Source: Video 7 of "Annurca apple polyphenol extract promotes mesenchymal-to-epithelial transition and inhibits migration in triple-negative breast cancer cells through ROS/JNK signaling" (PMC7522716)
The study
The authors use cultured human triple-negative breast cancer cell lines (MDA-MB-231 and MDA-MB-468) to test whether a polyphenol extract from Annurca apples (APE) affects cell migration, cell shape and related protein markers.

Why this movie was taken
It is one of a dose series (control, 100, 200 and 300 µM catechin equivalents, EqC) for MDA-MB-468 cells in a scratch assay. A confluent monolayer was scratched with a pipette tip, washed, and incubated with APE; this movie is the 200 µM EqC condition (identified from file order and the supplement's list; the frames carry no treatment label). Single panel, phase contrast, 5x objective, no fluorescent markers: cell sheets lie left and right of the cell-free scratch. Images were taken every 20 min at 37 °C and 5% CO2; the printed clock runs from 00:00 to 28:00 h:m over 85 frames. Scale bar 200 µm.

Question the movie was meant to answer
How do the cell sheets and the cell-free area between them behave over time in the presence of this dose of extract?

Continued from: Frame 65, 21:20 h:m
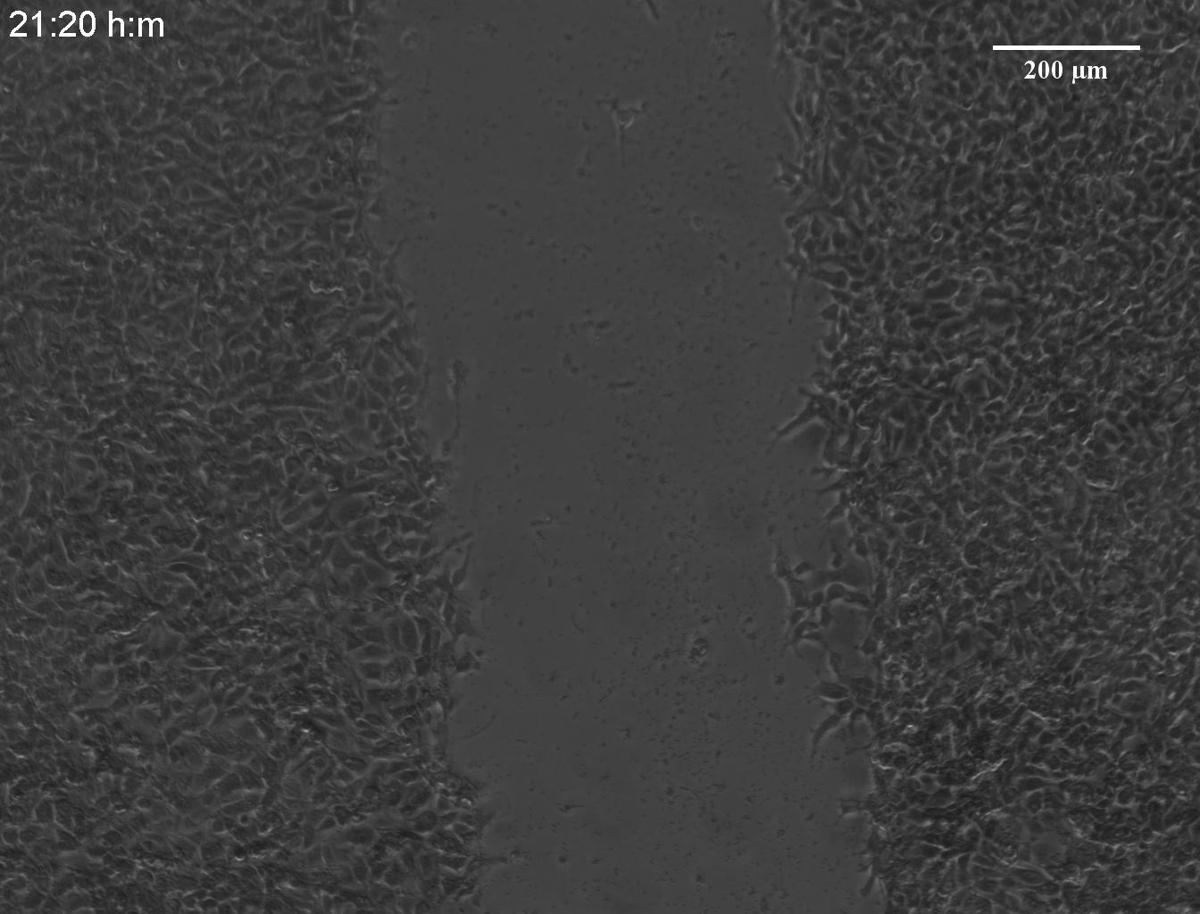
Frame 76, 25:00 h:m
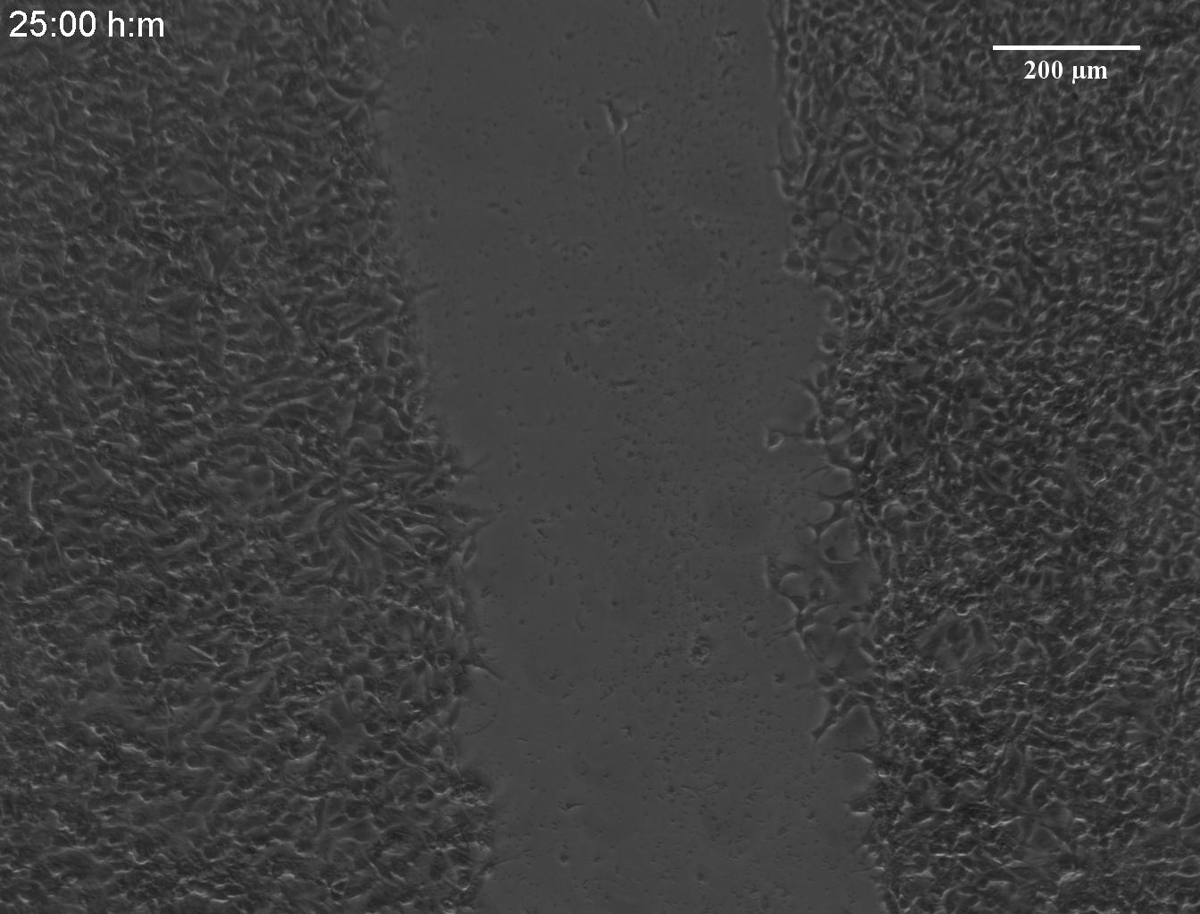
The initially ragged sheet stays stalled, and the cells at its front spread flat rather than advance. Smooth, faintly outlined bodies with rounded edges reshape inside the shelf from about 22:00 without opening a larger gap, which supports very thin, spread cells there. Similar webs span the arms of the lower spiky group. The shelf's tips gain 10 µm or less. The forked group above thins to a small foot on a slender tether, suggesting a held adhesion that followers did not reinforce. A flattened patch also develops within this sheet behind the shelf, perhaps from locally lower density.

The opposite sheet remains joined and gains about 0-25 µm, with elongated cells streaming toward its forward bulge. The spindle-shaped cell ahead of it loses its elongated form: at 22:20 a single bright, rounded cell sits about 50 µm along the line of its process, and by 22:40 a rounded pair lies against the edge. This is probably the same cell pulling back and dividing, although it may instead have landed beside another rounded cell.

The gap is roughly 400-550 µm wide, and neither sheet shows widespread rounding.

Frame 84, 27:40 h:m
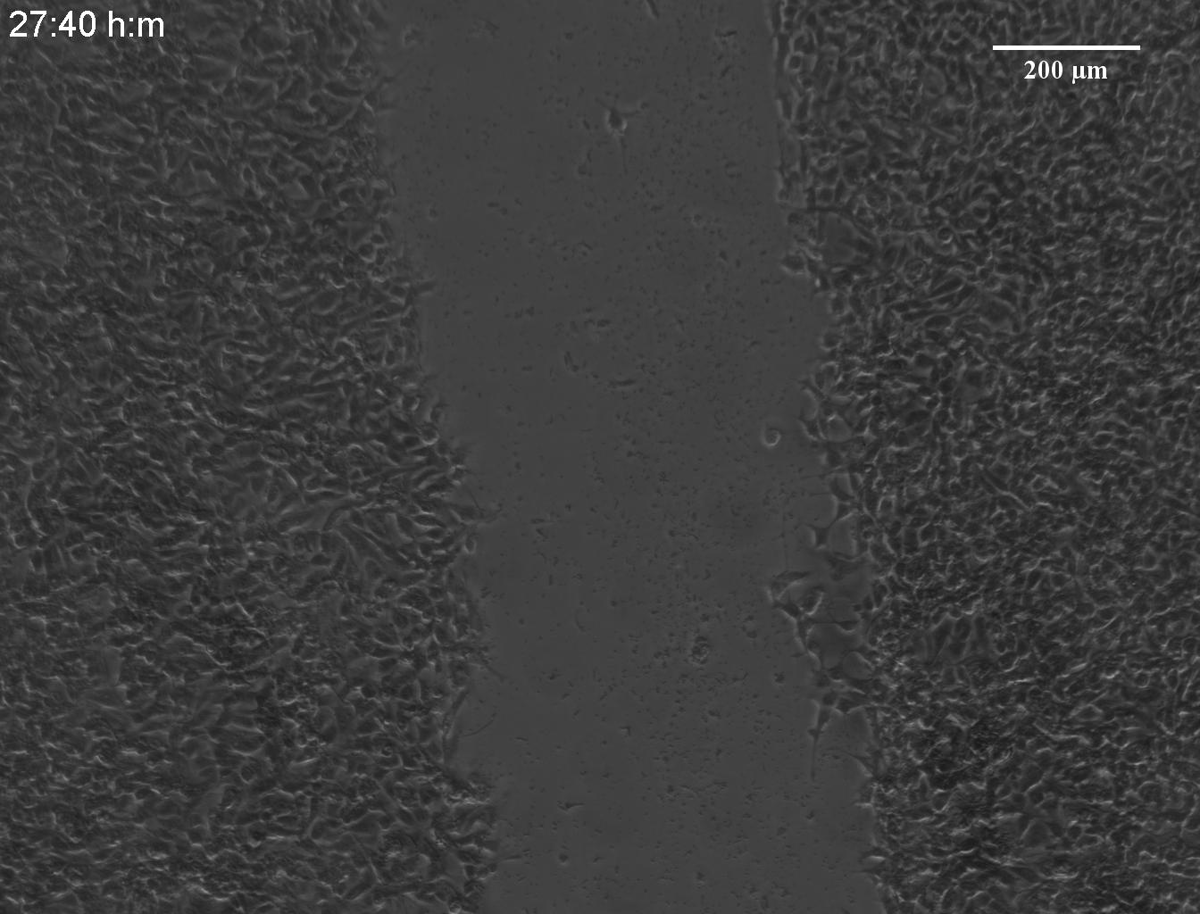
Both fronts have almost stopped advancing, although cells at the initially ragged edge still remodel their attachments. The forked group's slender tether still spans to the sheet at 26:20-26:40, fades by 27:00 and is no longer continuous by 27:40. Its foot stays put on the bare substrate as a small, rounded body, while the sheet's edge gains little. The tether probably thinned until it broke, or withdrew and left the foot behind, because cell-body contraction outlasted a grip that followers never reinforced. Whether the remnant is a whole cell or a fragment is unclear.

The shelf's arms shift around their smooth, flat cells, but its tip barely moves. The lower spiky group draws out a process about 50-60 µm long, running along the wound rather than across it, so this extension adds little closure. The flattened patch behind the shelf persists without becoming an obvious hole.

On the opposite sheet, most changes are within 10 µm, and thin processes reach out without the joined edge following. The gap remains roughly 400-540 µm wide, against about 800 µm at the start. Cells are still attached and active without widespread rounding, so the stall looks more like weak net migration than mass death. The companion untreated sheets also slow late, but from a much narrower gap.

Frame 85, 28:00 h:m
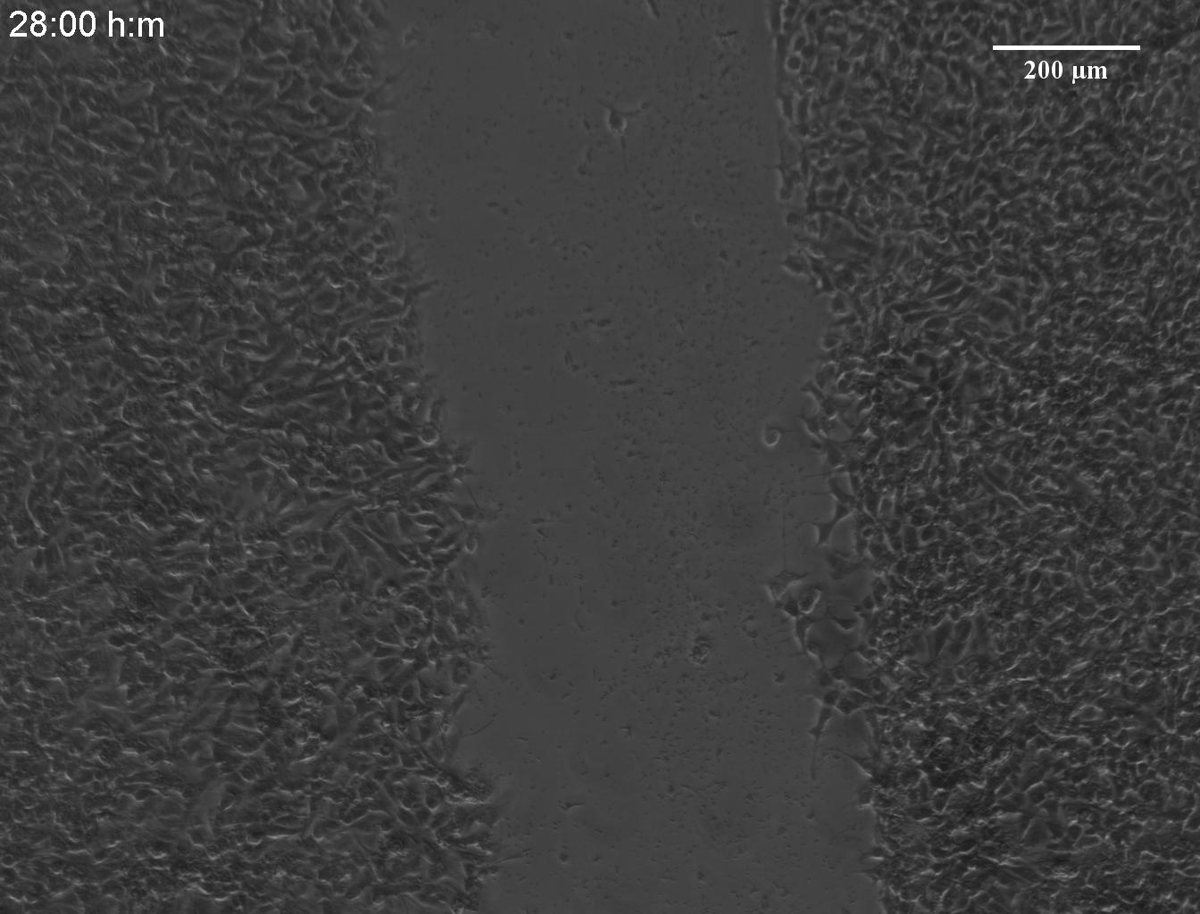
Neither sheet makes a measurable net advance in the final 20 minutes, so the border cells end the recording attached but stalled. The shelf's arms and the smooth, flat cells between them hold their positions. One bright-edged cell near its tip looks slightly rounder, too small a change to call division or death. The lower spiky group keeps its long process along the wound, and the detached body stays fixed to the substrate with only a short stub of its tether, so those adhesions persist without drawing followers outward. The flattened patch behind the shelf also persists without opening.

Over 28 hours the gap narrowed from roughly 800 µm to 400-540 µm, a loss of about 40%, so cells at this dose moved and polarised but did not close the wound. The companion untreated gap lost about 70% in the same time, so closure here was clearly slower than in that field. The 300 µM movie lost about 60%, more than this one, so single fields do not show a simple dose effect. The held protrusions with little follow-through fit weak coupling between grip, contraction and followers, but that is a guess. Without widespread rounding, mass death is an unlikely explanation, and phase contrast cannot split slower migration from fewer divisions.

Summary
Scratched MDA-MB-468 sheets can close a gap when border cells polarise, grip the substrate and contract while followers stay joined; division can add cells. Here the sheets only partly closed it. For about 5 h the initially ragged right sheet settled and crept forward while much of the left margin held still, some of this probably folded cells re-adhering. From about 5:40 both sheets advanced as joined fronts, and by 10:20 the left led at about 11 µm/h, with recessed cells catching up with leading points. Cells pointed more clearly into the gap by 14:40.

From about 14:20, and clearly by 16:00, cells in the right sheet's central shelf spread into thin, flat patches framed by narrow strands. That front made little net gain after about 17:00, whereas the left kept moving until about 24:00. By 27:40 both had almost stopped, although cells still reshaped. The gap fell from about 740-850 µm to 400-540 µm. Protrusions held without follow-through may reflect poor coupling between grip, contraction and followers; this is a guess.

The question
At this dose the two sheets stay attached, active and mostly cohesive, but narrow the cell-free area by only about 40% in 28 h. The 00:00, 8:20, 17:40 and 28:00 frames show this: gradual narrowing, slowing late, with an open gap at the end. Relative to fixed debris, the left edge moves about 140-260 µm and the right about 50-160 µm depending on position. Neither sheet shows widespread rounding, so mass death is unlikely to explain the incomplete closure. The companion untreated gap lost about 70%, and each of its edges already moved about 16 µm/h in the first 4 h, against 7-9 µm/h here, so closure is slower than in that field. The 100 and 300 µM gaps lost about 46% and 60%: all three treated fields close less than the untreated one, but the effect does not rise with dose, and each condition is a single field with a different starting gap. The movies therefore support slowing with extract only provisionally, and cannot split it between motility and division. In the related line MDA-MB-231 this extract arrests cells in G2/M [PMC6736874], so fewer divisions could contribute.

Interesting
1. A loose round body in the upper gap at 00:00 has settled by 3:00, becomes branched by 14:40-17:40 and by 28:00 is compact with long processes, yet travels only tens of micrometres. If it is one cell, spreading survives while net movement is poor. Moderately sure, from one example. Test: track sparse cells across doses, including untreated, with nuclear and viability dyes.

2. The right front becomes a mix of narrow strands and very thin, wide cells, and a foot is left on the substrate when its tether fails between about 26:40 and 27:40. Thin cells and strands also appear at the untreated front and in the 100 µM movie, so they are probably a trait of this line's free edges, not an extract effect. Sure of the shapes, unsure why this stretch stalls. Test: count flat border cells per edge length across doses; image E-cadherin, paxillin and myosin live, with blebbistatin to lower contractility.

3. A spindle-shaped cell ahead of the left edge is followed at 22:20 by a single rounded cell and by 22:40 by a rounded pair against the edge, a probable division; meanwhile cells behind the left bulge elongate and stream toward the gap by 25:00-28:00. Division has therefore probably not stopped completely, and the elongation could be stretching by leaders or a partial shift toward a mesenchymal shape. Moderately sure of the division, fairly sure of the elongation, not its meaning. Test: count mitoses with a nuclear label in treated and untreated sheets, and map cell shape against distance from the edge with E-cadherin and vimentin staining.

